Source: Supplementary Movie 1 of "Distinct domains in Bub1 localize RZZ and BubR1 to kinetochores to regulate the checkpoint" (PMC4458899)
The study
The authors remove Bub1 from cultured cells, put back full-length, deleted or truncated versions, and test which parts of the protein matter for recruiting other checkpoint proteins to kinetochores and for checkpoint signalling.

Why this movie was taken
It belongs to the live-cell complementation assay. The cells are immortalized mouse embryonic fibroblasts whose Bub1 exons 7 and 8 are flanked by loxP sites; 4-hydroxy-tamoxifen, added 24 h before filming, removes endogenous Bub1. Cells were transfected with human Bub1 tagged with Venus (fluorescent; reports where the added Bub1 is). In this assay 200 nM taxol, which disturbs microtubules and activates the checkpoint, was added 2 h before filming; the movie caption does not repeat this. Differential interference contrast and Venus channels were recorded with a 40x oil objective, one frame every 5 min. The first and last frames are greyscale and look like transmitted light; whether Venus is shown in between is unsure. No printed clock or scale bar is visible in these two frames.

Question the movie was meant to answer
How do cells given human Bub1-Venus behave if they enter mitosis, how long do they stay in it, and, if the Venus signal is visible, where is it and does it change over time?

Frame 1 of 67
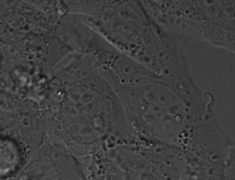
These mouse fibroblasts are in interphase: the two central cells lie flat and overlap their neighbours, and each keeps a large oval nucleus with a smooth, unbroken envelope. The nuclei hold denser bodies, probably nucleoli and, in mouse cells, clustered pericentromeric heterochromatin, while vesicles or lipid droplets gather in the cytoplasm around them. Nothing yet shows chromosome condensation or a spindle.

The checkpoint under test acts only once a cell enters mitosis. From other work, kinetochores lacking proper microtubule attachment recruit Bub1 to phosphorylated Knl1; Bub1 then helps bring in BubR1 and Mad1–Mad2, and the resulting inhibitor restrains APC/C-Cdc20, preserving cyclin B and securin. Taxol stabilises microtubules and damps their dynamics, leaving faulty attachments or low tension, so a competent checkpoint should hold cells in mitosis for hours, whereas cells without Bub1 should leave early. The experiment asks whether human Bub1-Venus can replace the deleted mouse protein.

A rounded, highly refractile cell at the field's edge could be mitotic or dying; its chromosomes cannot be made out. This transmitted-light frame relies on refractive differences and shows no Venus, so which cells express Bub1 remains unknown. Rounding and loss of the nuclear outline would mark mitotic entry.

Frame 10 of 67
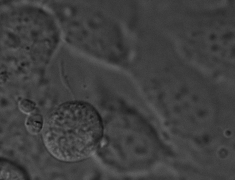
The left of the two central fibroblasts has entered mitosis. Its nucleolus-like body is still visible at about 20 min; by 30 min both that body and the nuclear outline are gone, placing nuclear envelope breakdown roughly between these times. The cell pulls in its margins as this happens, tapers to a tail, then becomes a smooth sphere by 40 min, tethered by a thin retraction fibre. In other cells, Cdk1–cyclin B drives this change by disassembling nucleoli, lamina and focal adhesions, while Ect2–RhoA stiffens the actomyosin cortex against internal pressure.

Its mottled interior may include condensed chromosomes, but no metaphase plate is evident. The smooth, unblebbed surface argues against apoptosis; the two small bodies beside it come from the earlier refractile cluster, probably debris from another cell. Focus has followed the taller cell, blurring its flat neighbours.

Entry needs no checkpoint, so Bub1 function remains untested; Venus is not visible. The mitotic clock starts near 20–30 min.

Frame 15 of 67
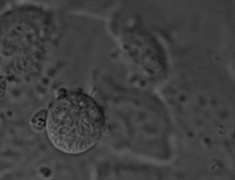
The rounded fibroblast is still in mitosis at 70 min, about 40–50 min after envelope breakdown. It keeps a taut, nearly spherical outline, without anaphase elongation, a furrow or respreading, so cyclin B–Cdk1 activity has probably stayed high. Its granular interior shows no convincing metaphase plate or separated chromosome masses. From other work, checkpoint-deficient cells often exit within tens of minutes even with taxol, so this delay begins to suggest a working checkpoint, but it is too short to show rescue by Bub1-Venus, which is not visible here.

The retraction fibre loses most of its visible length, probably as adhesion at its far end gives way. Small knobs gather on the cell's upper edge as one neighbouring body reaches it; they are probably adhering debris, though local blebs are possible. The rest of the cortex stays smooth, arguing against apoptosis.

Flat neighbours keep migrating. One to the upper right draws into a thicker, compact oval, which could be motility or early rounding.

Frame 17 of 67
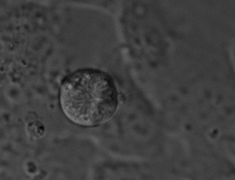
The rounded fibroblast remains in mitosis at 80 min, now about 50–60 min after envelope breakdown, and its interior shows radial order: from frame 16, clearer at 80 min, elongated bars fan out from an off-centre hub. These are probably condensed chromosomes, with centromeres held inward and arms pointing out, as in a prometaphase rosette or a plate viewed end-on. Taxol-bundled microtubule asters excluding organelles could look similar. Focus also rose, so the order may have been exposed as much as newly formed. Without separated masses or a furrow, anaphase has not begun; the checkpoint is probably still restraining APC/C, though rescue remains unproven without visible Venus.

The cell keeps its diameter but shifts about half its width away from the neighbouring body it had touched, consistent with weak mitotic adhesion. Its knobs flatten and are no longer distinct, leaving transient blebs or shifted debris both possible. The upper-right fibroblast does not round up, which favours motility over mitotic entry.

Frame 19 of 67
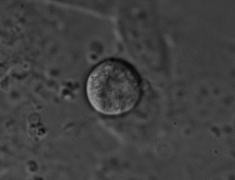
The rounded fibroblast is still held in mitosis at 90 min, about 60–70 min after envelope breakdown. It stays spherical at nearly the same diameter, with no elongation, furrow or respreading, so Cdk1–cyclin B is probably still high and APC/C-Cdc20 restrained. The radial bars persist more faintly at 85 min and give way to a coarse mottle at 90 min. The cell's focal plane changed, so this is not evidence that chromosomes rearranged or separated.

The cell moves about half its diameter past stationary debris, mostly in the last 5 min, so this is real displacement rather than stage drift. A small knob on its leading side travels with it, and a fine strand seems to run outward from there. That knob has stayed on the same side of the cell since about 45 min, far longer than a bleb usually lasts, so it is probably the base of a retraction fibre or an adhering fragment. Its fixed position also suggests that the cell has not rolled far. A pull through the strand, or passive drift of a loosely attached cell, could explain the movement. Bub1-Venus remains unseen.

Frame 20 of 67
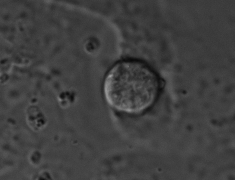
The rounded fibroblast remains in mitosis at 95 min, about 65-75 min after envelope breakdown, so its APC/C-Cdc20 is probably still restrained. The cell has neither elongated nor furrowed, and its coarse interior shows no plate or separated chromosome masses. The slightly faceted outline is too subtle to signal exit, especially with the focus now nearer the substrate.

The cell moves on by about a third of its diameter in the same direction, while the debris shifts far less. A flat neighbour's pale margin now curves up to the cell's trailing side and continues below it, where it has advanced too. A spreading lamella may therefore be nudging or carrying this weakly attached cell, an alternative to the pull suggested earlier. The knob still leads and looks pointed, as a tethered membrane attachment might, but the strand beyond it is no longer distinct. Neither force is proven, and the displacement says nothing about checkpoint strength. Bub1-Venus is still not visible.

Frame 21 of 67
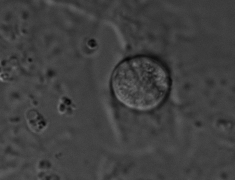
The rounded fibroblast remains in mitosis at 100 min, about 70-80 min after envelope breakdown, so cyclin B-Cdk1 activity is probably still high. Its cortex is smooth and nearly circular; the slightly greater width could reflect focus or mild flattening, and without a furrow or polar elongation it is not anaphase.

The interior now looks uneven, with a dark line running inward from the upper-left cortex and coarse, dark clumps toward the leading side. These may be unaligned condensed chromosomes beside organelle-rich cytoplasm, but a changed focal plane or a small tilt of the cell could expose the same pattern, and chromosomes cannot be separated from vesicles here.

The cell drifts onward more slowly, by about a sixth of its diameter. The neighbour's margin advances slightly above it but not below, so pushing by a broad lamella is less convincing, though local contact could still contribute. The leading knob, present for nearly an hour, shrinks to a low bump; a tether may have slackened there, or the knob may have tilted out of profile. Bub1-Venus remains unseen.

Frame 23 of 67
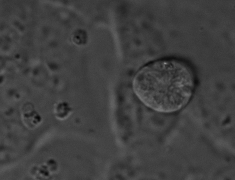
The fibroblast is still held in mitosis at 110 min, about 80–90 min after envelope breakdown, so its checkpoint is probably still restraining APC/C-Cdc20. Radial bars reappear inside it, converging on a hub toward the leading side, much as at 80 min. This recurrence suggests a persisting array that is visible only at some focal planes or orientations. It could be a rosette of unaligned chromosomes, or taxol-bundled microtubules that shape the surrounding organelles; the contrast cannot separate these. There are no divided masses and no furrow.

The cell becomes slightly egg-shaped and moves about a third of its diameter, mostly in the last 5 min. It leaves a gap from the neighbour's margin, which weakens the idea of a continuing push. The leading knob is prominent again by 105 min, so its earlier shrinkage was not a lasting release. A tether there could be pulling, with drag tapering the rear, though no strand is clear. Bub1-Venus remains unseen.

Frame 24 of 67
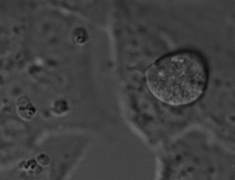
The fibroblast is still held in mitosis at 115 min, about 85–95 min after envelope breakdown: it has no furrow, polar elongation or respreading, so its checkpoint is probably still restraining APC/C. The radial bars give way to a fine, even mottle. They have come and gone with focus and rolling before, so this is not evidence that chromosomes moved or separated.

The cell travels on by roughly a fifth of its diameter, and its trailing upper edge is drawn into a blunt corner. A faint dark strand leads back from that corner, probably a retraction fibre still anchored behind and resisting the movement; a fold in the flat cell beneath could look similar. The leading knob is no longer distinct, which weakens the idea of a forward pull. The pale margin behind the cell swings toward it below, with vesicle-rich cytoplasm in between, so a migrating flat neighbour may be carrying it instead. Bub1-Venus remains unseen.

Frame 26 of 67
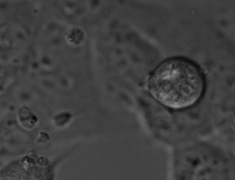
The fibroblast is still held in mitosis at 125 min, about 95–105 min after envelope breakdown, so APC/C-Cdc20 is probably still restrained. The trailing side is drawn into a clear, organelle-poor cone at 120 min, then shortens to a small nub by 125 min as the cell becomes rounder. This fits a retraction fibre tugging on the cortex and then slackening, or a bleb that cortical actomyosin pulls back in; a furrow would pinch the cell's middle, not one edge.

Coarse, worm-like dark elements mingle with paler patches inside. They may be unaligned condensed chromosomes, but no separated masses are evident and focus still varies.

The cell has almost stopped travelling. A small knob with a fine strand is visible again on its leading side at 125 min, so tethers may now hold it from both ends. The neighbour's upper margin spreads the opposite way, which weakens the idea that it carries the cell.

At the lower left, another fibroblast thickens, becoming granular with a tapering process. This could be early mitotic rounding or simple retraction; its nucleus cannot be judged. Bub1-Venus remains unseen.

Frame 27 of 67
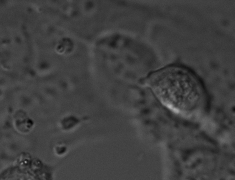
The fibroblast abruptly loses its mitotic roundness at 130 min, about 100–110 min after envelope breakdown, and is probably beginning to exit. Its sphere becomes a teardrop, drawn into a pointed tether at the former nub and stretched the other way. A pale, organelle-poor strip continues from that far end, but a flat neighbour's margin already ran there 5 min earlier, so it need not be a new process of this cell.

Stretching of this kind could precede anaphase and cytokinesis, or accompany slippage out of mitosis; in other cells, falling Cdk1–cyclin B lets cortical tension and adhesion change. Pulling by tethers on a still-mitotic cell remains possible. No furrow or pair of chromosome masses is seen. Its granular contents gather in an oval zone with clearer cytoplasm beyond, but no nuclear envelope can be made out. The smooth surface argues against death.

The lower-left fibroblast keeps contracting: its process shortens and its body bulges into a dome, which favours early mitotic rounding over simple retraction, although its chromosomes are not visible. Bub1-Venus remains unseen, leaving rescue untested.

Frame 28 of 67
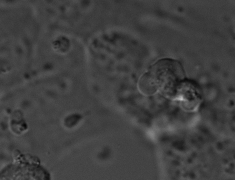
The fibroblast's cortex is now contracting violently at about 135 min, roughly 105–115 min after envelope breakdown. Large, clear blebs balloon from its upper and left sides, with a smaller one at the opposite end, while a deep indentation splits its granular cytoplasm into two unequal lobes. Locally, actomyosin probably squeezes cytoplasm until membrane detaches from the weakened cortex, and organelles have largely stayed out of the blebs.

Blebs at both ends with a constriction between them fit mitotic exit with attempted cytokinesis: as Cdk1 activity falls, RhoA drives contraction and polar blebs vent pressure. Taxol-distorted microtubules could misplace the furrow. However, disorganised contraction during slippage, or early apoptosis, could look similar, and the smooth surface that argued against death is gone; the dark clumps in the lower lobe cannot be identified as chromatin. Two reforming nuclei would support division; fragmentation, death.

At the lower left, the other fibroblast is now a smooth, dark-rimmed dome without its process, so it has probably rounded for mitosis. Bub1-Venus remains unseen.

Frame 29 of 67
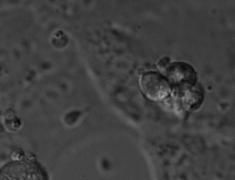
The fibroblast's contraction now partitions it into three large rounded lobes meeting at a central cleft, at about 140 min, with granular material wedged between them and small buds beside the upper pair. The left lobe sits roughly where a clear bleb had ballooned 5 min earlier, but it is now granular and sharply rimmed, so cytoplasm has probably been squeezed into it.

Three-way lobing could be multipolar furrowing: in other cells, taxol produces multipolar spindles, and RhoA-driven furrows can cut between several poles once Cdk1 falls. Those furrows often regress, leaving one cell with several nuclei. Large unstable blebs during slippage, or early apoptotic fragmentation, remain possible, because neither separated chromosomes nor nuclei can be identified, and the dark patch in the lower lobe is not clearly chromatin. A short strand below that lobe probably tethers it to the substrate.

If this is exit, mitosis lasted about 100–115 min. Bub1-Venus remains unseen, so this duration cannot yet be credited to it.

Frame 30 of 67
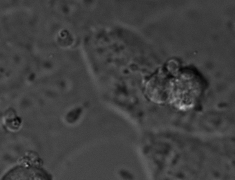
The fibroblast's three-lobed form is unstable: by about 145 min the two right-hand lobes appear as one broad, coarsely granular mass, while the left lobe persists, smaller and joined to it across a shallower cleft. If the right lobes have truly merged, the division between them was a bleb boundary or a furrow that regressed rather than a completed cut, which weakens the suggestion of three-way cytokinesis. In other cells, actin reassembles beneath a bleb and myosin II pulls it back; furrows attempted after taxol also often fail, so that tripolar mitoses yield two daughters (PMC10602348). Lobes rolling over one another could hide a cleft too.

A clear, round bud still sits above the cleft, and the outline is crumpled on the left and angular on the right, so the cortex is probably still contracting unevenly or pulling on residual attachments. A two-lobed cell could yet be dividing unequally, slipping out of mitosis or entering apoptosis, since neither nuclei nor chromatin can be identified. Renewed flattening would favour survival. Bub1-Venus remains unseen.

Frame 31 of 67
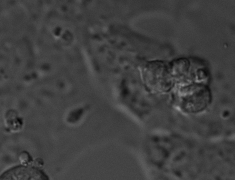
The fibroblast's cortex is still remodelling violently at about 150 min: within 5 min the broad right-hand mass is again divided, by a cleft between a rounded, sharply rimmed lower lobe and an upper part carrying a large rounded protrusion, a small bud and a pale, organelle-poor dome. The left lobe persists and is now better outlined. Three main parts have therefore returned in roughly the earlier arrangement. Either the cleft relaxed and re-formed, or the lobes had briefly overlapped and hidden it.

Actomyosin is probably driving cytoplasm between lobes while new blebs form where membrane detaches. Recurrence of the same cleft fits a persistent contractile band, perhaps multipolar furrowing after taxol, but repeated blebbing could also reuse a weak cortical site. Granular material still bridges the lobes, so complete cytokinesis is not established. Sustained blebbing, with no flattening, keeps apoptosis a serious alternative; no nuclei or condensed chromatin fragments can be identified. Bub1-Venus remains unseen.

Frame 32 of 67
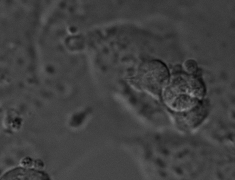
The fibroblast's outer lobes are beginning to spread at about 155 min, which favours a living cell leaving mitosis over one in apoptosis. The left lobe broadens from a ball into a wedge, with a straight lower edge and a pointed end on the substrate; the lower lobe extends away from it, flatter and angular. Adhesions are probably rebuilding as Cdk1 activity falls, though residual tethers could also stretch the lobes.

The central mass becomes a large, coarsely granular dome. A curved edge inside it encloses a lens-shaped zone, probably where it overlaps the lower lobe, although a cleft or large vacuole could look similar. Persistence of three parts, now moving apart, strengthens multipolar furrowing after taxol, but completed cuts remain unproven.

Blebbing now appears concentrated on the dome's upper side, where a round bud protrudes among smaller ones, so cortical contraction has not ended. No reforming nucleus is identifiable, and Bub1-Venus remains unseen.

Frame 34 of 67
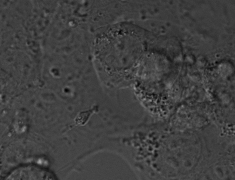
The fibroblast is still settling onto the substrate, which supports recovery after mitotic exit over apoptosis. At 160 min the left lobe loses its taut dome and becomes irregular and granular, while the cleft between the central and lower lobes remains. Two round, fairly clear blebs stand on the upper side, so cortical contraction has not stopped. A thin, forked process now rises beside the central lobe, perhaps a new protrusion or a neighbour's margin.

At 165 min focus drops to the substrate, so the blurred lobes and smaller blebs do not measure flattening. The left lobe is still raised, and the lower one has a broad, angular outline. The sharp vesicle cluster beneath the left lobe probably belongs to the flat neighbour, while the fibroblast below shows an interphase nucleus. Reforming nuclei cannot be assigned to the lobes, leaving complete cytokinesis unproven.

The lower-left fibroblast has now stayed a smooth, dark-rimmed dome for about 30 min since it rounded, so it is possibly held in mitosis as well; a flat cell lies against it. Bub1-Venus remains unseen.

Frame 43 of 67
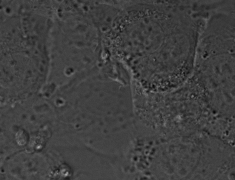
The fibroblast's products are returning to adhesion, so they have survived mitotic exit. A clear bleb still sits beside the lower lobe at 170 min. By 180 min prominent blebs are gone and the lobes have sunk into a broad, granular dome, which flattens through 195 min into angular sheets. Cortical contraction has probably subsided as low Cdk1 activity lets focal adhesions and stress fibres re-form. This makes apoptosis unlikely.

By 210 min two large, smooth nuclear outlines overlap within the vesicle-rich area, and a separate, finely granular sheet spreads beyond its crescent of vesicles. The vesicle cluster and at least one nucleus probably belong to flat neighbours that already lay under the lobes, so the granular sheet could equally be the product of mitosis and the two nuclei do not prove binucleation. Slippage, failed furrowing and multipolar division remain unresolved. A drop-shaped piece of debris that lay nearby before exit appears to reach the vesicle-rich margin by about 180 min.

The lower-left cell keeps its rounded rim until it slides out of the field at about 210 min, at least 70 min after rounding, so its exit is not seen. A flat neighbour beside it shows an interphase nucleus. Bub1-Venus remains unseen.

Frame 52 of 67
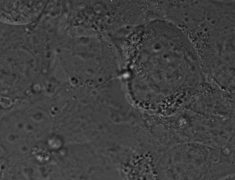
The area where the mitotic cell settled now shows two interphase nuclei, but they probably belong to flat neighbours rather than to a binucleate product. From 225 to 240 min, two smooth nuclear outlines with nucleolus-like bodies lie one above the other, separated at 225–230 min by vesicles and a thin line, probably a margin between stacked cells. Most of those vesicles leave as the nuclei press together by 250 min. Each keeps vesicles like those of the two flat cells that lay under the lobes: one group on its outer flank, the other a crescent around the lower nucleus. Failed furrowing in one cell cannot be excluded. The finely granular sheet beyond the crescent loses clear edges, so the mitotic products have probably flattened among their neighbours and their nuclei cannot be counted.

The lower-left margin of the pair rounds off as its fine tail disappears, probably by adhesion turnover and actomyosin retraction; a nucleolus-like body persists at 255 min. The refractile body holding a strand at this margin appears to be the debris picked up earlier, so it is probably not a midbody remnant.

A rounded, bright-rimmed cell appears at the upper-left edge, possibly mitotic. Bub1-Venus remains unseen.

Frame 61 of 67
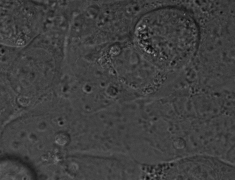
A second central fibroblast is probably entering mitosis. The upper-right member of the nucleus pair draws up into a smooth, dark-rimmed sphere between about 290 and 300 min, with vesicles packed along one side, while its partner stays flat with a nuclear outline and nucleolus-like body. Separation starts earlier, as vesicles build up between the two from about 280 min. Cdk1-driven de-adhesion and cortical tightening probably produce the rounding. The rounding cell's nucleolus-like body fades after 255-260 min, but changing focus prevents timing envelope breakdown, and no chromosomes are clear.

Because only one of the two rounds, the nuclei belong to separate cells. The rounding cell is more likely an undivided neighbour than a product of the first mitosis, which ended under three hours ago.

The refractile body follows the flat cell's margin until 290 min; a compact round body lies at nearly the same place from 295 min and is probably the same debris. A dark-rimmed, rounded cell is present at the lower-left edge from 260 min. It may be the cell that left the field there still rounded, or another that is mitotic or detached. Bub1-Venus remains unseen.

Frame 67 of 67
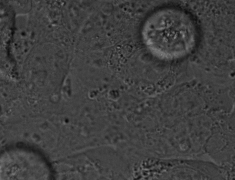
The second central fibroblast completes mitotic rounding. Between 300 and 330 min it draws in from a broad dome to a smaller, taller, nearly circular sphere, its lower edge lifting off the flat partner. That partner keeps a nuclear outline and nucleolus-like bodies, strengthening the view that they are separate cells. Vesicles confined to one side until about 310 min then spread inward and lie centrally by 325–330 min. This suggests that the nucleus no longer excludes them and the envelope has probably broken down, although rising focus could also reveal vesicles above it. Taxol-bundled microtubules may help gather them; short bars beside them could be chromosomes, but no plate is clear.

The lower-left cell stays rounded, about 70 min after appearing, its state unresolved. If it is the cell that left the field rounded near there at about 210 min, it has been round for over three hours, but this identity is unproven. The movie ends before either cell exits, so only the first fibroblast gives a usable duration, roughly 100–115 min. That delay fits some checkpoint activity, but without visible Bub1-Venus or a Bub1-deficient control here, rescue and Bub1 localisation cannot be judged.

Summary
The spindle assembly checkpoint holds a cell in mitosis while kinetochores lack proper attachment. From other work, kinetochore Bub1 helps recruit BubR1 and Mad1–Mad2, which restrain APC/C-Cdc20 and so preserve cyclin B.

One fibroblast can be followed through this state. Its nucleolus-like body and nuclear outline disappeared between about 20 and 30 min, and it was a sphere by 40 min. It stayed round, without a furrow or clear metaphase plate, until about 125 min, while drifting over its flat neighbours. At 130 min it lost its roundness. From 135 to 155 min its cortex blebbed and constricted into two or three unstable lobes, probably as Cdk1 activity fell. The lobes then settled, blebbing subsided by about 180 min, and spreading continued to about 210 min, so apoptosis is unlikely. Whether it divided, slipped out or failed cytokinesis is unresolved: the two nuclei later seen there probably belong to flat neighbours.

A lower-left fibroblast rounded at about 125–135 min and was still round when it left the field at about 210 min. A rounded cell present at that edge from 260 min to the end may or may not be the same one. A further central fibroblast rounded from about 290 min and was still round at 330 min, when the movie ended.

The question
The movie answers this partly. One cell enters mitosis (frames 5–9), stays rounded (9–26), begins to exit (27–28) and re-adheres (32–43). Envelope breakdown to exit takes roughly 100–115 min, assuming 5-min intervals. The lower-left cell (rounding at frames 26–28, out of view by about 43) gives only a minimum of about 70 min of rounding, and the last cell (59–67) gives no duration.

The movie shows only greyscale transmitted light, so Bub1 expression, localisation and change over time are not answered. The delay is compatible with some checkpoint activity, but it is short for a robust taxol arrest: in other work, HeLa cells in 200 nM taxol stayed in mitosis throughout 4 h of imaging (PMC4773433). Without Bub1-deficient and full-length controls, one cell cannot show rescue or failure.

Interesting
1. The exiting cell formed several lobes, and similar clefts reappeared between 140 and 155 min. Taxol-induced multipolar spindles may have directed several furrows, which in other cells often fail in part (PMC10602348), although blebbing at weak cortical sites could look alike. Confidence is low to moderate. Filming H2B, tubulin and anillin or active RhoA, then counting the nuclei in each product, would separate these.

2. Radial bars converged on a hub at 80 and 110 min, and faded as focus or cell orientation changed. They could be a chromosome rosette, or taxol-bundled microtubules arranging organelles. Confidence is moderate that an array exists, low about its identity. Z-stacks with DNA and tubulin markers would identify it.

3. The mitotic cell travelled mainly between 85 and 115 min while remaining round. A knob stayed on its leading side from about 45 to 110 min, too long for an ordinary bleb, which makes a tether there plausible; migrating neighbours could also move a weakly attached cell. The movement is well supported, its cause is not. Labelling membranes and integrins, cutting retraction fibres with a laser, or filming isolated cells would test these forces.

